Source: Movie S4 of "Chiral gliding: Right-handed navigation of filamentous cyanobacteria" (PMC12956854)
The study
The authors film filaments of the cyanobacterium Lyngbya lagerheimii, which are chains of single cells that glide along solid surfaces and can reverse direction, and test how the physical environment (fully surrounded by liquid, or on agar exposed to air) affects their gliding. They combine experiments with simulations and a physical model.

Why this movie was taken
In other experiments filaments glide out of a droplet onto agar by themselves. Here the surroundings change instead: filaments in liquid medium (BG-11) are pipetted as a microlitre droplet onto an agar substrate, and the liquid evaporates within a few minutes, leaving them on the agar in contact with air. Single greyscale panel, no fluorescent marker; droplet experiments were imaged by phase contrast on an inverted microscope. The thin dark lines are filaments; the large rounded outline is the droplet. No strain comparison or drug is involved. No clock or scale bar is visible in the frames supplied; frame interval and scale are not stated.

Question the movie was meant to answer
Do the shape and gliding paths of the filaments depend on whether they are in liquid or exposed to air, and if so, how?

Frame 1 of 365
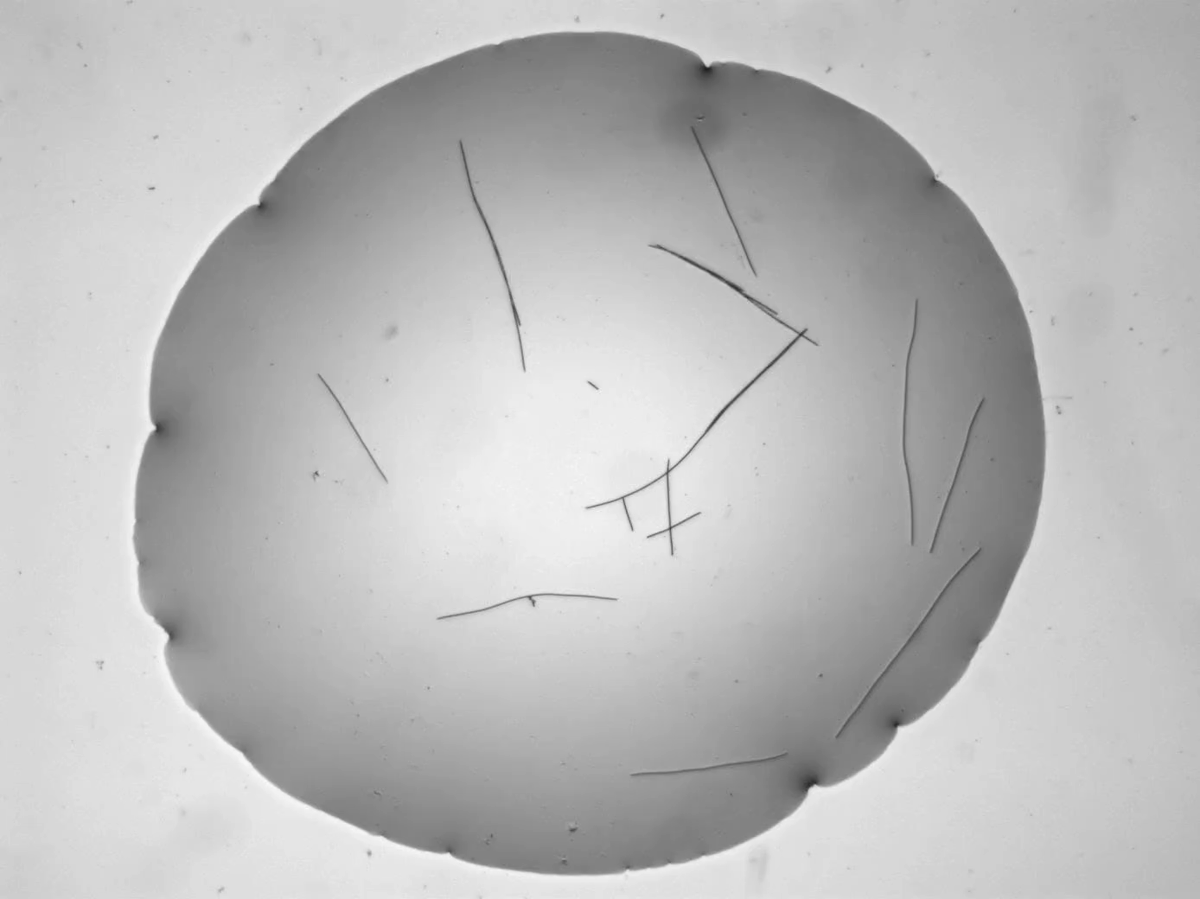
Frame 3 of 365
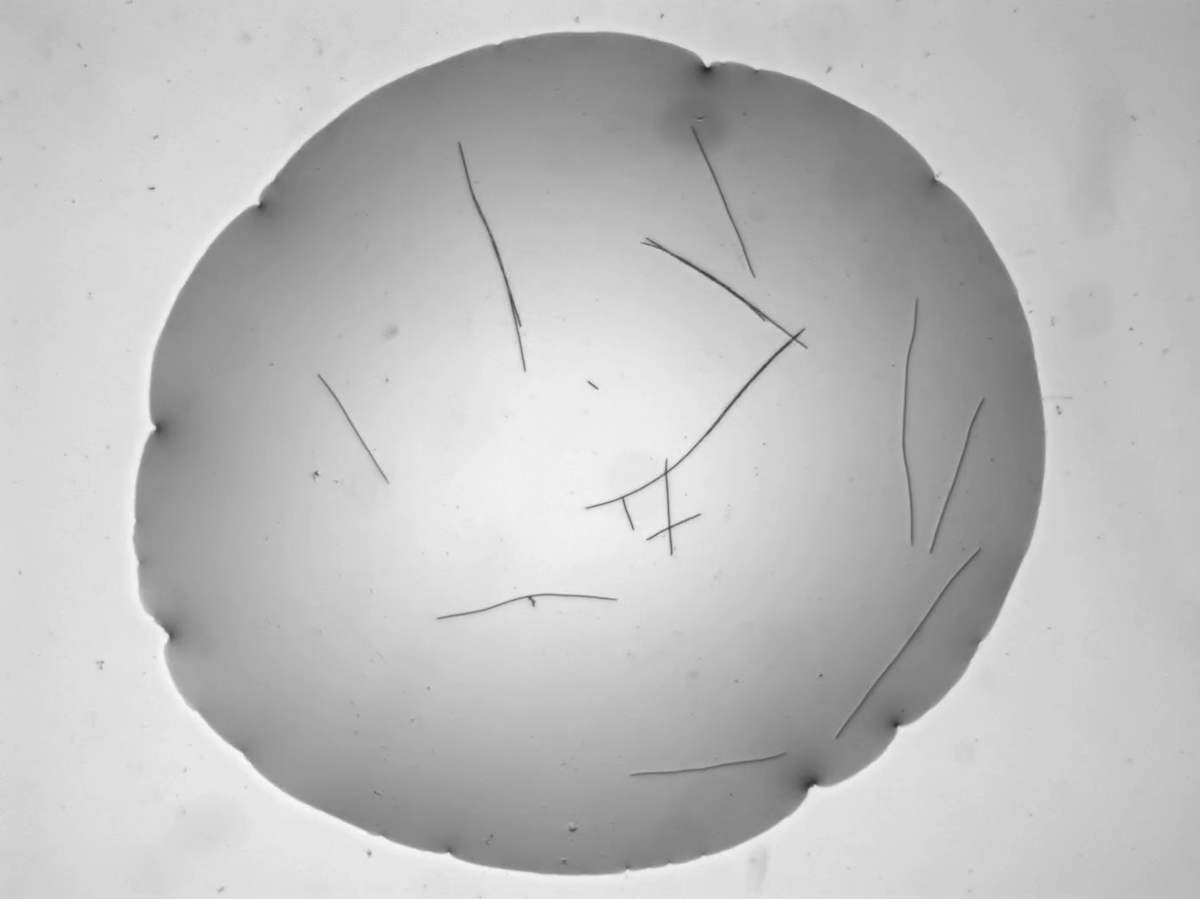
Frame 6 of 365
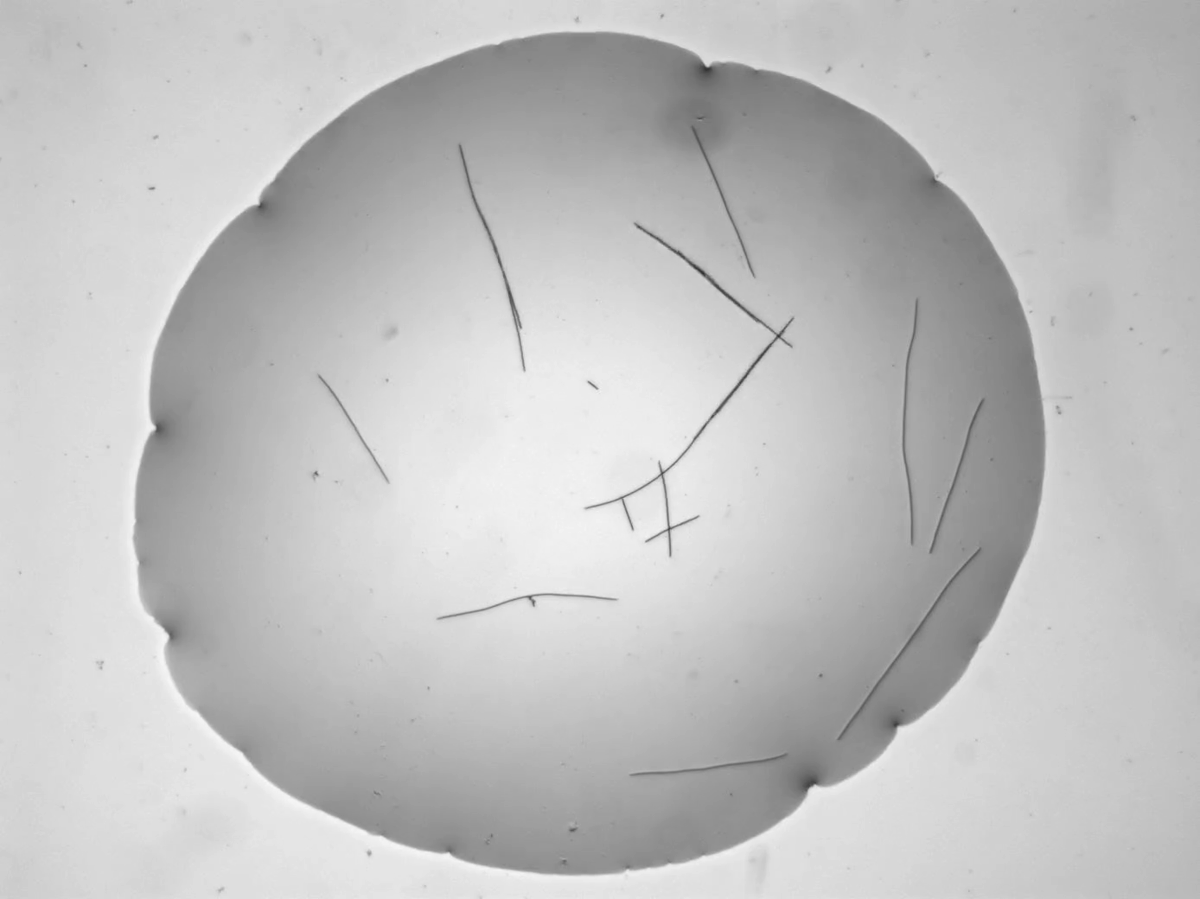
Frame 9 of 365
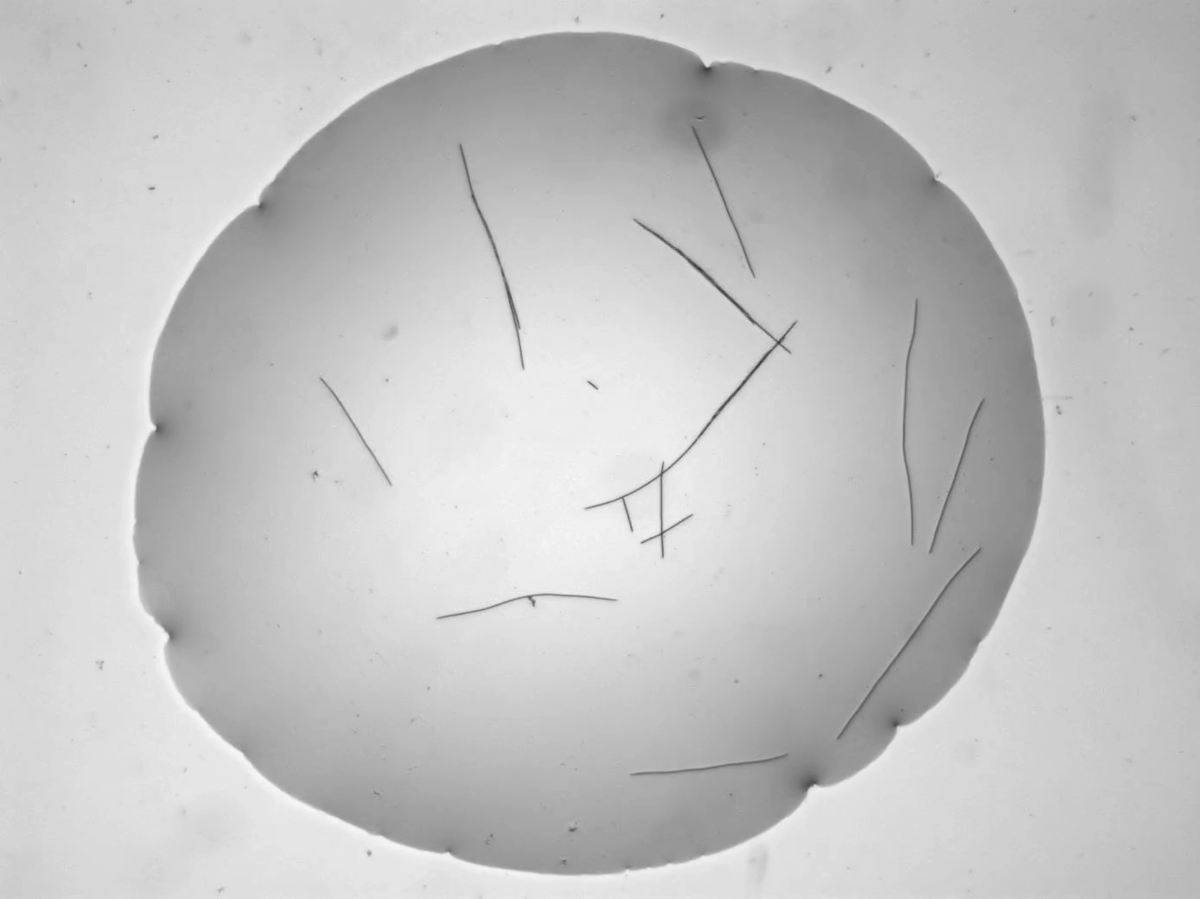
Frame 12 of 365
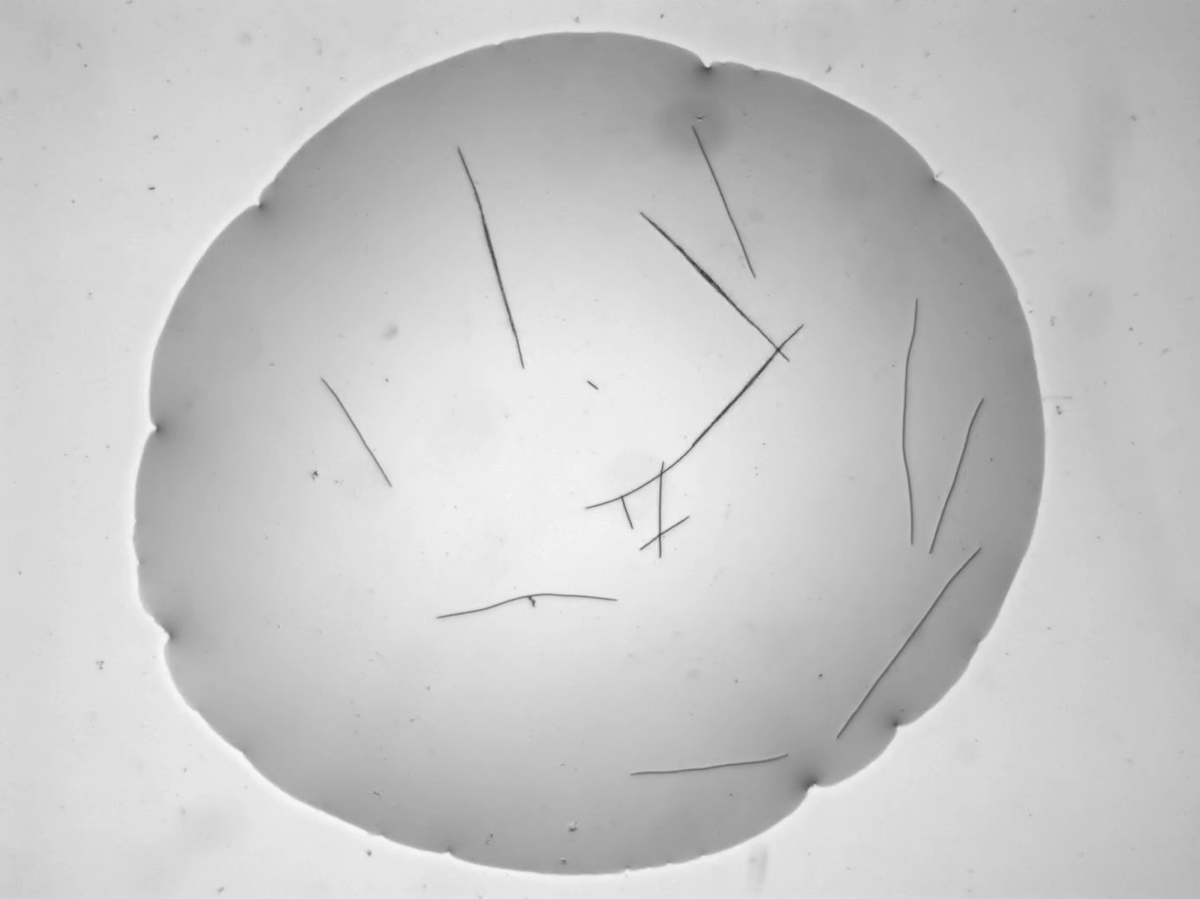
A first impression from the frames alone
Air exposure seems to switch net gliding on in single filaments that barely moved in liquid. Frames: over frames 1-42 the rim-side singles hold almost the same position and shape. By frames 84-148 the same filaments all translate along their axes by a large part of their length. The background asks about shape and path, but the movie also shows a change from near rest to sustained gliding. Inference: close contact with agar may be needed for traction, or air (oxygen, drying, solute concentration) may stimulate motility. Recovery from pipetting or unequal frame intervals could also explain it.

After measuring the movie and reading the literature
Stranded filaments start gliding once droplet dries
In one drying droplet, six of seven lone bacterial filaments lay almost still in the thin liquid and all seven glided along their length around or after the moment the liquid left them, but clustered filaments in the same liquid were active and the paper already says gliding began after drying.

Does drying start these cyanobacteria gliding? The tests that would prove a cause, a plain-medium droplet kept from drying and a rewetting, are absent from the data. What can be seen is a change of behaviour in one droplet.

I followed seven lone filaments along their own axes. Under liquid (frames 1-42) six of seven moved less than 3 px at the tracked end; the left one wandered 13 px. The retreating film uncovered them between about frames 50 and 58. All seven then glided, 33-66 px in frames 84-125, the five cleanest at no less than 20 times their wet rate. The stage did not drift. Figure labels suggest early frames may span less time, by at most a factor of about 1.8: too little, and the filaments did not start together.

Several measurements speak against a simple air switch. In the same liquid the clustered central filaments were active: 25-37% of their outline left its place in 15 frames, more than after drying, partly by swinging sideways. The paper's other liquid movies also show motion, measured in S1 and S2 and seen as stills in S5 and S9. Order of exposure did not predict order of starting: B, C and D, uncovered among the first, reached half speed 27-35 frames later, while A, E and F took 4-15 and G began just before full exposure. The rank correlation is negative, about -0.57, and with seven filaments not significant. Pauses in liquid also occur in S1 and S2.

My preferred account, an inference at about even odds, is that the leaving liquid presses weakly held filaments onto the agar and gives working machinery grip. Related filaments glide in contact with solid surfaces. A recovery period after pipetting is the main rival; the S2 droplets cannot exclude it because they contain xanthan. Stimulation by air or solutes is untested.

The headline is already in print. The source's Methods say filaments 'started to glide on the substrate after total desiccation', and the Fig. 2E legend, with panels I opened, says they 'start to glide on the dry surface'. The paper uses the movie to show right-hand bending. What is left is a gradual, uneven start-up that I did not find in the parts read. Phormidium placed on agar is reported to move at once, so the lag may deserve a look, but seven filaments in one droplet cannot separate it from a clock or from individual variation. I score the finding low: true here, already stated, cause open.

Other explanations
1) Recovery from pipetting, a clock from deposition (about 25%). FOR: no non-drying control; onset does not follow exposure order; gradual ramp. AGAINST: central filaments active from frame 1; S2 filaments displaced from the first frames after vortexing, though in xanthan; half-speed frames still spread from 52 to 86.
2) Air, oxygen, solutes or drying as a stimulus (about 10%). FOR: timing; 27-35 frame delay in B, C, D. AGAINST: gliding in liquid in S1, S2, S5, S9; paper reports about 20% slower gliding outside liquid; G starts before full exposure. No test possible.
3) Chance pauses (about 9%). FOR: in S1 the filament barely moves between frames 31 and 37, and in S2 47-81% of filament length stays in place over 8 frames, about 2 min; some filaments there stay still for long. AGAINST: six of seven singles still together for about 45-50 frames, and none after.
4) Frame-interval change (<3% as full cause). FOR: Fig. 2E labels 0, 2, 15 min match about frames 1, 60-64, 281, i.e. about 2 then 3.5 s per frame, or rounded labels. AGAINST: at most 1.8-fold versus at least 20-fold; onsets are not simultaneous.
5) Halo or capillary flow (<3%). FOR: 1-3 px shifts as the front passes; F bends then. AGAINST: steady travel for up to about 100 frames with reversals, while debris stays put.

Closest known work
Nearest: PMC12956854 (source, opened): states the same event; gives no kinetics and no cause. Left as new: only the per-filament delay and ramp (7 filaments).
PMC8794177 (Phormidium lacuna; opened, passages): on agar filaments 'started to move instantaneously', in circle segments; in liquid, rapid sideways motion. Same: axial gliding on agar, lateral motion in liquid. Differs: no filmed drying; immediate start, unlike the lag in B, C, D.
PMC11178357 (eLife 2024; opened, passages): gliding needs solid contact, works in liquid-filled chambers, force and friction rise together. No drying.
PMC12286601 (eLife 2025; opened, passages): stops and speed ramps at reversals, detachment on glass as a possible loss of propulsion; droplets dried 10-15 min before imaging. Onset not filmed.

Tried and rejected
Drift rejected (<=0.05 px). Spliced frames: one intensity jump at 250-251, outside the window and without a position jump; a four-frame ripple in frame differences looks like compression. First kymographs used wrong coordinates and were discarded. First edge tracker failed for A, C, D when wet, replaced. Frame interval rejected as sole cause. Exposure order as the predictor of onset failed (Spearman about -0.57, n=7). Absolute speeds not claimed: Fig. 2 scale bars give about 1.3 um/px and a droplet about 0.9 mm wide in panel A, while panel G axes imply about 3 mm.

